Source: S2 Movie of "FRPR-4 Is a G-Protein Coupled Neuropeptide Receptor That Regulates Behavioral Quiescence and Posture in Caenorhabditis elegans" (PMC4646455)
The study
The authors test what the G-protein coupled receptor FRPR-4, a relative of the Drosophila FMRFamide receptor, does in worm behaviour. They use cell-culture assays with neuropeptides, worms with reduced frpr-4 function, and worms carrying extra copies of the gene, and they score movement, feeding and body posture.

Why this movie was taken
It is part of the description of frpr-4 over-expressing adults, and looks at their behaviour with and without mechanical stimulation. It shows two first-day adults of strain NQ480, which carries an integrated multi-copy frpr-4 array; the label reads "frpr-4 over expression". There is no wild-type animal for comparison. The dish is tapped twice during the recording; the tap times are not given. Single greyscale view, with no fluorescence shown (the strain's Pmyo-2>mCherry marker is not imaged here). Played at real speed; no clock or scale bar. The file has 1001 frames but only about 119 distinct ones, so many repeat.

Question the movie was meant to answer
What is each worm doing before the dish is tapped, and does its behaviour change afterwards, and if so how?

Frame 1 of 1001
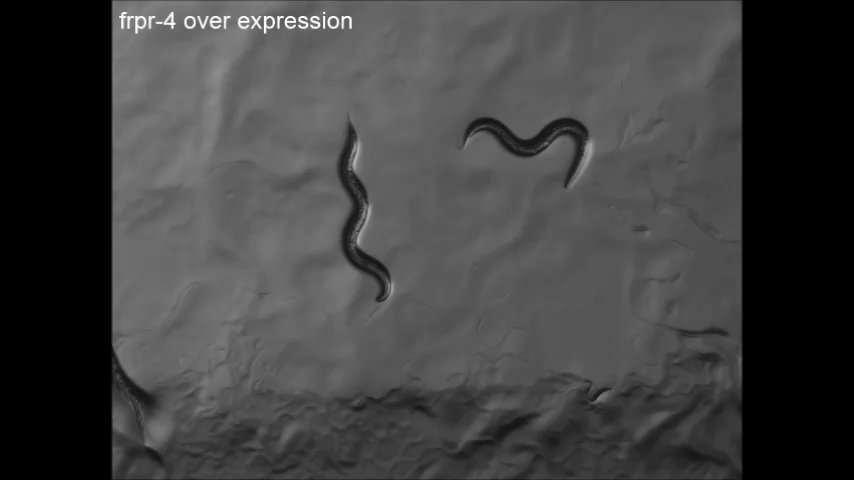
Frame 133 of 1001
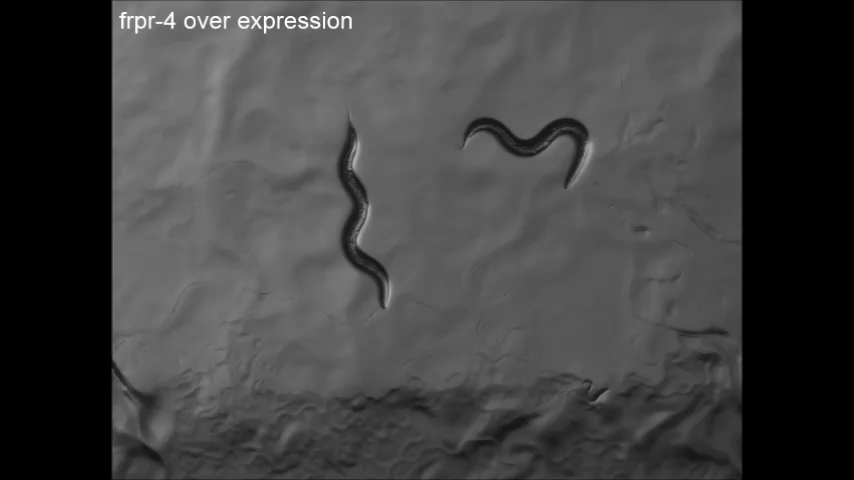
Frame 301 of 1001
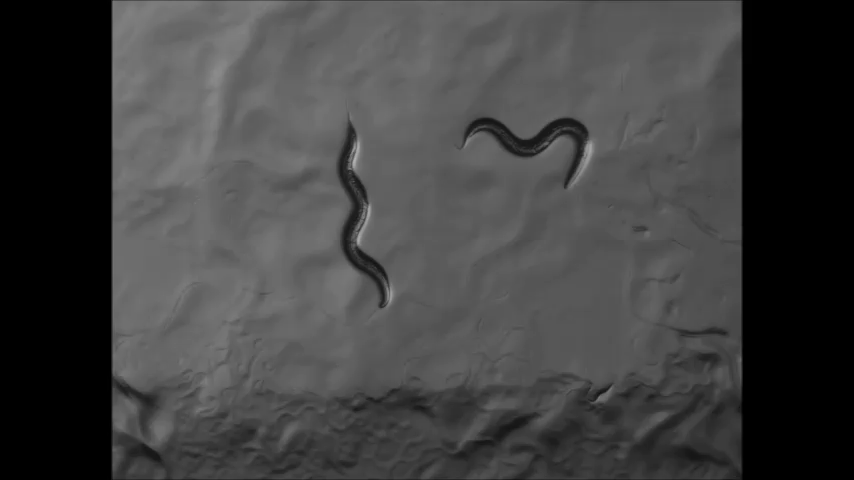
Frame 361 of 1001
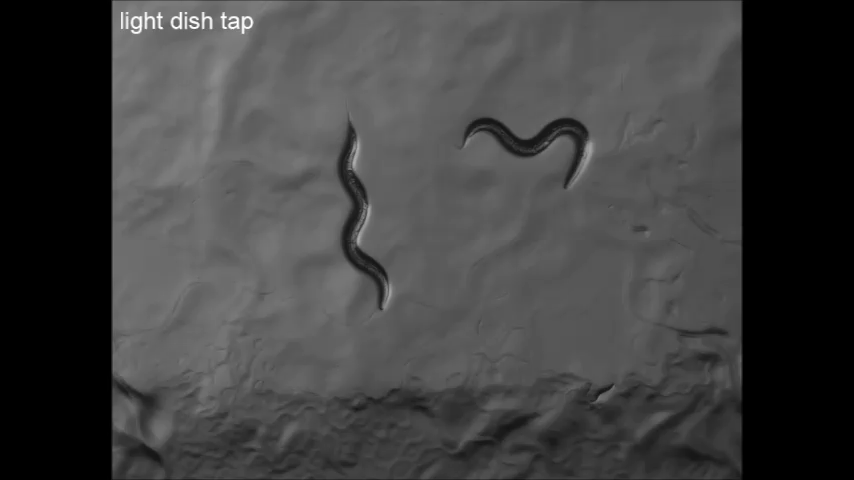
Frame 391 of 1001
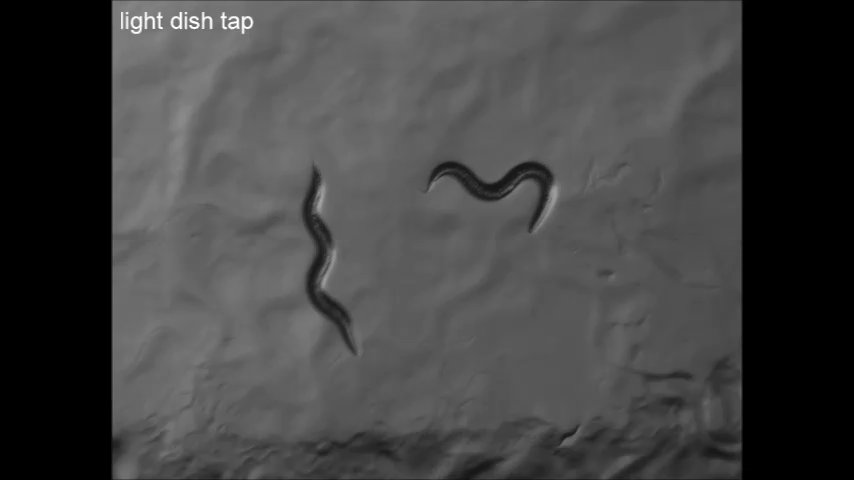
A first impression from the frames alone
The two adults swap posture: bends deepen in the reversing worm and flatten in the forward-crawling one. Frames: the left worm starts with several shallow bends. After reversing it has fewer, much deeper bends in view and stops in that shape (about 757-997). The right worm starts in fewer, deep bends and becomes steadily shallower as it goes forward. Inference: the still deep-bent posture may not be a fixed trait of the animal but a record of the last motor programme, with the final reversal wave frozen when drive lapsed. The right worm's opening posture would then be that of a worm that had stopped after a reversal. This differs from the notes' idea of quiescence-linked muscle tone. Two animals only, and the left worm's rear is out of view at the end.

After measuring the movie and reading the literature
Two tapped worms change bend depth in opposite directions
After a hard tap one worm backed up with broader, deeper bends and stopped with its shape held (1 of 1 stops), while the other crawled forward, first with bends just as deep and then with shallow ones, so two animals cannot show that crawling direction decides how bent a paused worm is.

The decisive test, many pauses scored by the movement just before them, could not be made. S2 contains one post-tap stop, and pauses in the other opened movies could not be measured. Two over-expressing worms were counted here, with no tapped wild type, so nothing below extends to the strain.

What is seen. The left worm backs up about 0.7 body lengths. Its mean normalised curvature rises from 4.3 shortly before the taps (5.3 at frame 1) to 6.7, and its end-to-end span drops to 0.64 of its length. Its half-waves lengthen to 0.38-0.39 body lengths, and its mid and rear bends sharpen. It then stops, steps slightly forward and holds its shape to the end, with some relaxation in front. The right worm goes forward about as far. It becomes more bent at first (6.3 to 7.3) and only later shallow, about 2.5. The exchange is real, but 'steadily shallower' is wrong.

Is this a rule of direction? The evidence is mixed. Against it, the right worm's new forward bends turn 155 and 135 degrees, like the reversal's 135-146. In S4, same strain off food, mean depth is 5.46 forward and 5.65 in reverse (labels swapped after N2 calibration), and 1 of 2 reversals is shallower than the run before it. For it, both worms appear to retreat a little after the light tap and both are slightly deeper. The single N2 reversal deepens, and 7 of 8 S4 forward runs become shallower, two of them barely. The first reader's guess that the right worm had stopped after a reversal cannot be tested: no trail is visible, and the front-to-rear measure I first used against it failed on the left worm's own reversal.

I therefore favour two ordinary tap responses in worms that started in different states, plus one worm holding its shape when it stopped (about 60%). Direction-set posture remains possible (about 20%). Whether the hold is active tone or friction is untested.

The paper reports the two tap responses in the S2 caption, shows deep bends during movement in Fig 3, and excluded quiescent bouts from bend measurements. It does not analyse pause posture by direction. Stopping with the body wave frozen is already known from RIS activation, which needs FLP-11. FLP-11 peptides activate FRPR-4 in cultured cells, but no experiment here connects them to this stop. What is left as new is a single example, so interest is low.

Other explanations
A. Direction of the last movement sets pause depth (first reader): about 20%. For: 1 of 1 stop in S2; slight deepening with retreat in 2 of 2 worms after the light tap; 2 of 3 reversals in S3 and S4 deeper than the run before; one S1 worm rests fairly straight at the end of a long fresh trail (visual only). Against: 1 of 2 S4 reversals shallower, equal means in S4, new forward bends as deep as reversal bends. The right worm's opening direction cannot be told: no trail was seen ahead or behind.

B. Quiescence-linked active tone holds the posture: about 15%. A greyscale view cannot separate tone from passive friction on agar.

C. Individual or arousal difference: part of the best explanation. The source caption calls the left worm foraging and the right quiescent before the taps. It cannot be separated from direction, since each direction after the harsh tap was seen in one worm.

D. Artefact (pan, repeated frames, cropping): under 5% for the sign of either change. The camera is still after 583, and the left increase is present at 655 before the mask touches the image top. Later left values are cropped.

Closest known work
PMC6736843 (opened), the nearest: RIS activation stops locomotion with bending angles 'frozen' and posture maintained; FLP-11 and GABA are needed. Same: wave held in place with some anterior relaxation. Differs: optogenetic stop of forward movement, no frpr-4. Left as new: only one frpr-4 over-expressor holding its shape after a tap-evoked reversal. FLP-11 peptides activate FRPR-4 in cell culture; a link to S2 is untested.

PMC4148232 (opened): NLP-12 from DVA deepens bends, and wild-type bend depth changes with time off food. Same: bend depth is modulated and transient. Differs: food removal rather than taps; no pause posture by direction in the passages read.

PMC12520774 (opened): flp-15 mutants have deep bends that distort reversals. Differs: another gene, no pause posture in the passages read.

PMC4099128 and PMC8626090: abstract openings only.

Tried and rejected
- Withdrawn from my first draft: that the right worm's opening posture is a halted forward wave because it is deeper in front (7.2 v 5.1). The same measure fails inside this movie: only 3 of 6 sampled left-worm frames during the reversal (559-739) are deeper behind, against 10 of 13 right-worm frames deeper in front.
- Withdrawn: that the movie's deepest bends are made by forward movement. The sharpest was inherited from the rest posture, and the left tail beyond 85% of the body, outside my window, shows very strong curvature about 580-650 (kymograph; 41 deg angle at 631).
- Lawn trails as a record of earlier direction: none seen at the start; trails may fade.
- Head/tail from width: ambiguous in the long S4 and S6 segments and opposite to my first assumption. Sign was fixed by assuming N2 mostly goes forward, so forward and reverse labels in a check must be swapped.
- S1 pauses: worms crowded; not scored.
- Wave speed as cause of depth: correlation 0.16 in S4 forward frames.
- Failed and rerun: checks and one script in 29.

